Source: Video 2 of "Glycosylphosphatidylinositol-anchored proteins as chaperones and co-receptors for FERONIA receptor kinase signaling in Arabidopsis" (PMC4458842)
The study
The authors ask whether and where FER and LLG1, a GPI-anchored protein, meet in plant cells, using mutants, binding assays and live imaging.

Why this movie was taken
It is part of the bimolecular fluorescence complementation (BiFC) tests in transiently transformed Arabidopsis protoplasts. LLG1 and FERΔK (FER without its kinase domain, which expresses better than the full-length protein) each carry one half of the yellow fluorescent protein Venus, behind a signal peptide that sends them into the secretory pathway. Yellow appears where the halves come together, reporting that the two proteins are close. The cell also expresses ARF1(Q71L), a mutant reported earlier to block transport from the endoplasmic reticulum to the Golgi. One panel, one yellow channel, part of one protoplast; no labels, clock or scale bar. 200 images, played about 3 times faster than acquired; the exact frame interval and pixel size are not given. Related still images were wide-field, but the mode for this movie is not stated.

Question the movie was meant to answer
Where inside the cell is the yellow signal, what form does it take, and does it change over time?

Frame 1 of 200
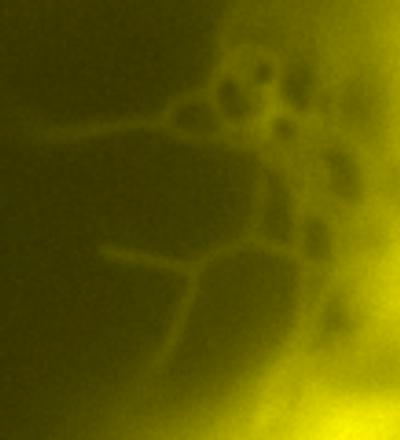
The protoplast is holding the reconstituted Venus, and so the LLG1–FERΔK pair, in what looks like its cortical endoplasmic reticulum. The signal follows thin tubules that meet at a three-way junction and enclose open polygons, with one branch seeming to end freely or leave focus. Closer to the brightest region the mesh tightens around small dark gaps, which could be cytosol between ER elements or organelles such as plastids that exclude the reporter. The brightest area is probably deeper, thicker ER-rich cytoplasm blurred by out-of-focus light, so its brightness need not mean more pairing there.

Normally both proteins enter the ER through their signal peptides, LLG1 receives its GPI anchor there, and both travel through the Golgi to the plasma membrane. ARF1(Q71L), locked in its GTP-bound form, should hold cargo back in the ER. The experiment therefore asks whether LLG1 and FERΔK already meet there, before export. Because Venus halves usually stay joined once assembled, the signal marks where paired proteins now reside, and the block is what makes the ER a likely meeting place. No ER marker is shown, so the identification rests on shape; plant ER is usually restless, and movement of this network would support it.

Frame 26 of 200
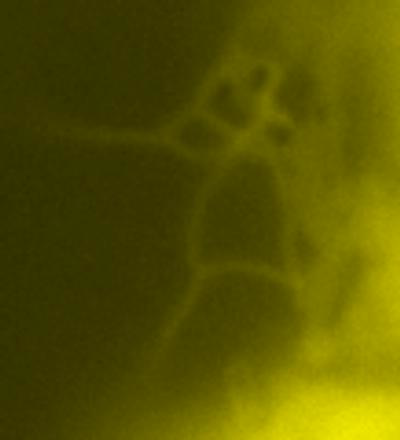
The ER network is remodelling, and it has just closed a new polygon. The branch that seemed to end freely first curls at its tip toward the tight mesh, then hooks over. Between frames 13 and 18 it becomes continuous with that mesh as a bowed tubule, which straightens somewhat and is still attached at frame 26. That persistence, with the three-way junction kept, favours true joining over two tubules crossing in projection, though membrane fusion itself is not resolved. In other plant cells, myosin XI on actin moves ER tubules and the atlastin-like GTPase RHD3 fuses them; both probably act here.

Along the edge of the ER-rich cytoplasm, the gaps shift, narrow and are partly lost, which suits cytosol between moving ER elements better than rigid plastids. This restlessness strengthens the ER identification. The Venus-marked LLG1–FERΔK pair stays in the network as it rearranges, so ARF1(Q71L) has not frozen ER movement.

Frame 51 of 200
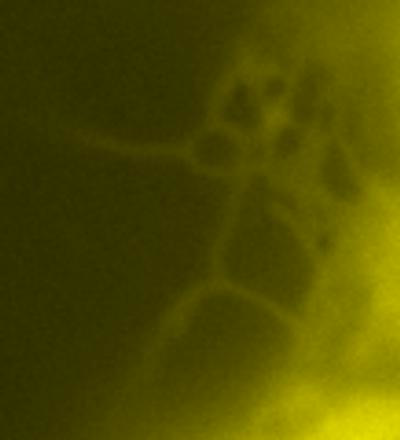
The ER keeps its connections while changing its geometry. The tubule that closed the polygon stays attached throughout, which strengthens the case for true fusion, and its bow flattens until the three-way junction approaches an even Y. Membrane tension pulling along all three arms probably produces that shape. The junction and the fine mesh also move together toward the ER-rich cytoplasm, each by less than about two tubule widths, so part of this motion could be cell or stage drift.

The polygon's inner border changes more locally: from about frame 34 a short tubule projects into the lumen-free space, swings, and lies obliquely across its upper part by frame 51, narrowing it. Nearby, a gap opens within the denser ER by frame 43 and persists. Drift alone cannot explain these changes; actin–myosin pulling is a likely cause.

The LLG1–FERΔK signal remains in tubules and mesh, and a brighter mesh node stays put, probably a small sheet or overlap. At the rim of the brightest cytoplasm, however, an outlined oval with a darker core shows at frames 40–41 and again, rounder, at 45–49. It is several tubule widths long and changes orientation quickly. ER wrapped around a jostling organelle would look like this, but a deep ER loop or even a Golgi stack cannot be excluded.

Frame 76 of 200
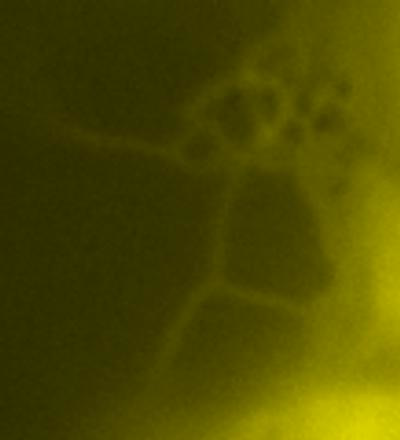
The ER undoes its earlier narrowing of the polygon: the oblique tubule swings back toward the dense ER, lies along the border by frame 59, and is indistinguishable from it by about frame 63. It may have fused side-on, retracted or simply overlapped the border. The polygon widens, while a nearby gap in the dense ER shrinks and largely fills by frame 76, as ER probably moves into that cytosolic space.

The closing tubule and three-way junction persist, and the junction shifts only slightly and ends near where it began, so drift cannot explain these changes. A slight thickening on the junction's outer arm, the one leading away from the dense ER, appears to approach the junction and is gone by about frame 70, perhaps a small sheet or side branch sliding along the tubule. In the fine mesh, one ring broadens and small gaps appear beside it. The bright node elongates and then thins, behaving like changing ER rather than a stable body.

The LLG1–FERΔK pair remains in this network, where no discrete bodies travel. At the rim of the brightest cytoplasm the oval body, or one like it, shows again at frames 56–59 and 61–64, now mostly as a rod, so something there turns over rapidly without leaving the spot.

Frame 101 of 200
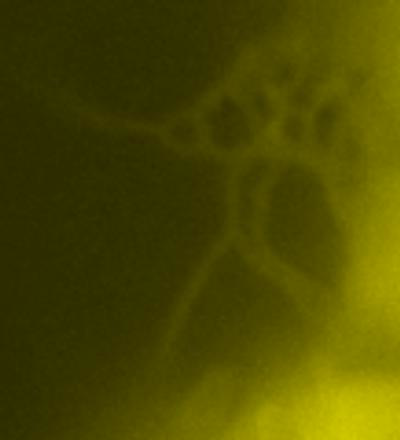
The ER sends a new tubule across the polygon. Around frame 89 a short projection dips from the fine mesh; by frame 91 it lies beside the closing tubule with a slit between them, by frame 93 its tip has passed the three-way junction, and by frame 97 it has followed the junction's inner arm nearly to the dense ER. By frame 101 the two can no longer be separated along much of that arm, leaving a narrow slit near the junction. Fusion, close apposition or overlap could explain this. Growth along an existing tubule suggests a shared actin track, probably with myosin pulling the tip.

Just before, mainly between frames 81 and 86, the junction slides about five tubule widths toward the mesh, shortening the closing tubule and bending the inner arm. The mesh barely moves meanwhile, so this is junction sliding rather than drift, probably driven by unequal tension. The mesh also reshuffles its gaps and its outer edge straightens.

The LLG1–FERΔK signal appears along the new tubule as it extends, as expected if the pair spreads through continuous ER. No discrete bodies travel along this network; a rod at the rim of the brightest cytoplasm shows briefly at frames 94–95, still of uncertain identity.

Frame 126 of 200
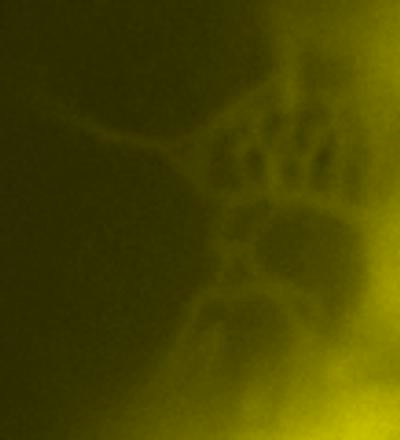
The ER turns two neighbouring tubules into a cross-linked set of small polygons. The new tubule and the inner arm are separate again by frame 103, so their earlier merging was more likely close apposition than fusion. Around frame 109 they meet near the three-way junction, and by frame 113 a short bridge links them, dividing the slit into an upper and a lower gap. The links persist as the lower gap widens and the arms below spread into an arch. Holding together while being pulled apart favours real fusion, probably by RHD3, though crossing tubules are not excluded.

The whole fine mesh meanwhile travels about five tubule widths toward the brightest cytoplasm, and the cross-link moves the same way. Behind it the mesh draws out a thick strand, clear from about frame 120, that still ties it to ER-rich cytoplasm. The edge of the brightest cytoplasm stays in place, so this is real displacement rather than drift, probably motor pulling or cytoplasmic flow. The large polygon rounds up, as tension would do. From about frame 115 a free-tipped tubule pokes up inside the arch, and at the mesh's outer corner a small ring shrinks and fills by about frame 122.

The LLG1–FERΔK signal stays in this network, with no discrete bodies travelling along it.

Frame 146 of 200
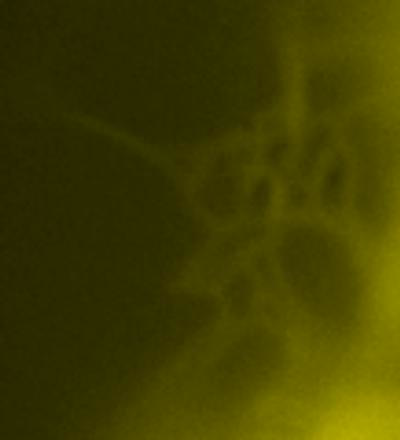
The ER is reworking the small polygons beside the large one fastest. By frame 129 the arch is drawn up into a narrow peak at the cross-link and the lower gap is lost. The free-tipped tubule inside the arch has meanwhile risen alongside its outer limb, and where it meets the peak several transverse tubules appear by frames 133–136, like rungs. These reorganise by frames 139–143 into oblique struts around a new small polygon. Such turnover suggests repeated pulling, sliding and joining, probably by actin–myosin and RHD3, though overlap could mimic some links. The network's free side is drawn into a point by frame 146, as if one vertex were being pulled or held by an unseen anchor.

The struts crowd the large polygon, which narrows into a slanted oval, mainly after frame 139. At the fine mesh's outer corner, a small gap reappears around frames 129–133, so the earlier filling was reversible, a brief sheet or lost focus; the neighbouring ring then enlarges. The mesh travels about three tubule widths further toward the brightest cytoplasm, whose edge stays still, and the strand behind it lengthens and sharpens, so the displacement is real rather than drift.

The LLG1–FERΔK signal still follows this ER. Oval or rod-shaped bodies show again at the rim of the brightest cytoplasm at frames 128–131 and 138–140.

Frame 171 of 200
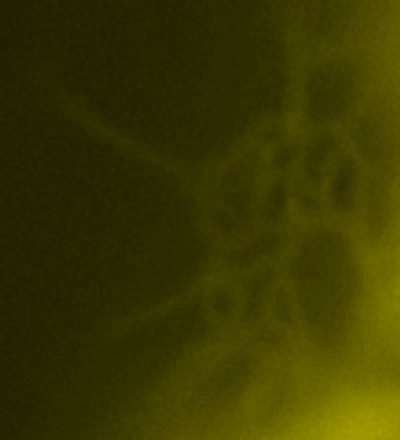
The ER pulls a new tubule out of the pointed vertex on its free side. The point advances as a broad, bright wedge, probably a small sheet, until about frame 154, is drawn into a slender tubule by frames 155–156, and lengthens in nearly the same direction through frame 171, its end fading or leaving focus. From about frame 160 the tubule runs in one straight line with a strut crossing the network behind it, as if both followed one track. This favours the pulling I proposed over passive holding; myosin on actin is probable, though a moving attachment to the plasma membrane or an organelle could also do it.

Behind it, the oblique struts reorganise into a row of small polygons by frame 171, while the slanted large polygon becomes a narrower, upright oval and the gap below narrows. The free edge between the new tubule and the long older one curves smoothly inward, as a membrane under tension would. In the fine mesh, the outer ring becomes subdivided from about frame 159, by new cross-links or overlap.

The LLG1–FERΔK signal extends along the new tubule, with no discrete bodies travelling along it. A rod at the rim of the brightest cytoplasm shows repeatedly, clearly at frames 152–154 and 160–163.

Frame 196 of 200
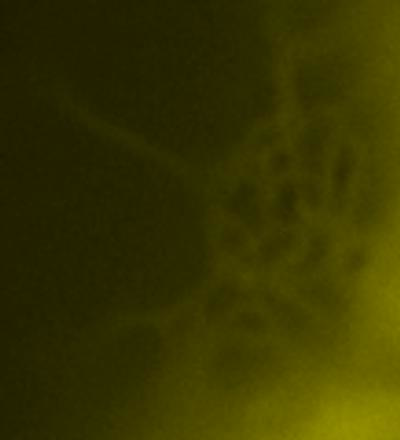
The ER dismantles its large polygon, the longest-lived gap in this network, and replaces it with finer mesh. The polygon still has a wide lumen at frame 175, narrows into a slanted gap by frame 179, and is broken up by frame 183 as neighbouring tubules and hazier ER occupy its space. Small gaps remain there through frame 196. Tubules probably slid inward and joined, though overlap or deeper ER moving into focus could contribute. The neighbouring row goes the other way: its small polygons merge into an arch by frame 179 and a rounder gap by frames 183–188, so cross-links were probably lost or slid aside, before new strands divide it again by frame 196. From about frame 178 a small, round, sharply dark spot moves in from the dense ER and settles beside the mesh by frame 187. Keeping its shape while its surroundings change, it may be an organelle that excludes the reporter.

On the free side, the tubule nearer the brightest cytoplasm bends into an arch by frame 196, while the other stays nearly straight, suggesting a changed pull or anchor on one only.

The LLG1–FERΔK signal still follows changing ER. Rod-like bodies show at the rim of the brightest cytoplasm at frames 173–178 and 182–188, so ER retention fits the network but is not proved for every bright structure. The slow, even dimming is probably bleaching and need not mean less pairing.

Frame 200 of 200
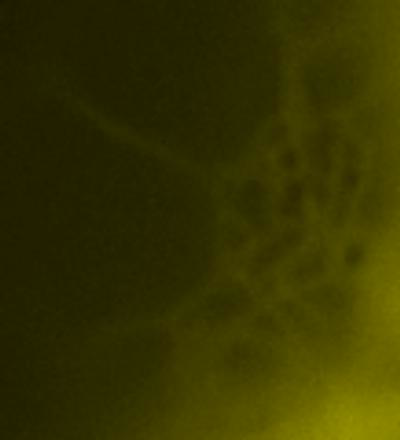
The ER keeps adjusting to the end, though over four frames the changes are small. The long tubule on the free side, nearly straight at frame 196, bows by frame 198 and stays slightly curved, still attached at its base, so its tension probably eased or something pulled it sideways. In the fine mesh, an elongated gap shortens to a small rounded one by frames 199–200, probably as tubules slid around it. The round dark spot beside the brightest cytoplasm keeps its place and only becomes clearer, which focus could explain; a steady, round exclusion fits an organelle better than a gap being reshaped. The whole mesh also shifts slightly toward the dense ER, partly drift perhaps.

Across the movie, the LLG1–FERΔK pair stays in a tubular, polygonal network that continually remodels, along which no discrete Golgi-like bodies travel. Shape and behaviour together strongly suggest ER. Oval or rod-shaped bodies recur at the rim of the brightest cytoplasm and remain unidentified. With ARF1(Q71L) present, this supports pairing before Golgi export, but without an ER marker or an unblocked cell in view, the movie alone cannot prove where the proteins first met.

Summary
LLG1 and FERΔK enter the ER through their signal peptides, and ARF1(Q71L) should hold them there by blocking export to the Golgi. Reconstituted Venus marks where the joined pair resides. Throughout the movie it follows tubules and polygons that look like cortical ER and never stop remodelling. Times are frame numbers because the interval is not given.

A loose branch joined the mesh at frames 13–18, closing a large polygon. A short tubule narrowed that polygon from about frame 34, then swung back by frame 63. A new tubule extended across it at frames 89–101, was separate from its neighbour again by 103, and became cross-linked to it at 109–113. From about 101 to 150 the fine mesh travelled some ten tubule widths toward the brightest cytoplasm, drawing out a thick strand behind it, while that cytoplasm's edge stayed in place. Rungs and struts turned over through frame 146. A pointed vertex was drawn into a new tubule at 146–171. The large polygon broke up at 175–183, leaving finer mesh by frame 200. Actin–myosin pulling and RHD3 fusion probably drive these changes, but neither was imaged.

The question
The signal lies in a tubular, polygonal network that strongly resembles cortical ER, plus a bright region that is probably thicker ER-rich cytoplasm. Its form is clearest in frames 1 and 51. The network changes continuously (compare 51, 126, 171 and 200), but the signal stays in it, and no discrete Golgi-like bodies travel along it. One exception to a purely reticular pattern recurs at the rim of the brightest cytoplasm (see below). The signal falls by about 40%, gradually and about equally in dark and bright areas without losing sharpness, so bleaching is the likeliest cause.

The movie answers form and change clearly, but location only partly: there is no ER marker, and only part of one cell is shown. ER retention fits the ARF1(Q71L) block, but without an unblocked cell the movie cannot show that the block caused it. Because joined Venus halves rarely separate, it also cannot show when or where pairing began, and since split YFP halves can assemble on their own [PMC4100113], the yellow signal needs a non-binding control not shown here.

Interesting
First, an outlined oval or rod, roughly five tubule widths long, shows and vanishes at the rim of the brightest cytoplasm (clearest at frames 5, 41, 49, 63, 139 and 177). It turns between frames, and sometimes has a darker core. It could be ER around a jostling organelle, a deep ER loop, or a Golgi stack that escaped the block; ARF1(Q71L) at low level let another cargo build up in the Golgi of tobacco protoplasts [PMC3794775]. I am confident it is there, not of what it is. Golgi and mitochondrial markers would decide.

Second, one long tubule on the free side persists from frame 1 to 200 while the mesh at its base reorganises. Its visible outer part also swings by several tubule widths, so a single fixed ER–plasma membrane contact is not well supported; its far end fades from view. Co-imaging VAP27 or NET3C, and depolymerising actin, would test anchoring.

Third, a new tubule grew along an existing one (frames 91–101), was separate by 103, and was bridged to it by 113. Contact alone may therefore not be enough for fusion, or the tubules may have overlapped at different depths. I am fairly sure of the sequence, less of the fusion. Fast confocal imaging in *rhd3* and wild-type cells, with labelled actin, would help.

Fourth, a few wide polygons gave way to finer mesh by frame 200. Retained cargo, illumination stress or deeper ER entering focus could explain this; my confidence in any one is low. Z-stacks of an inert ER marker, with and without ARF1(Q71L) and at lower light, would separate them.

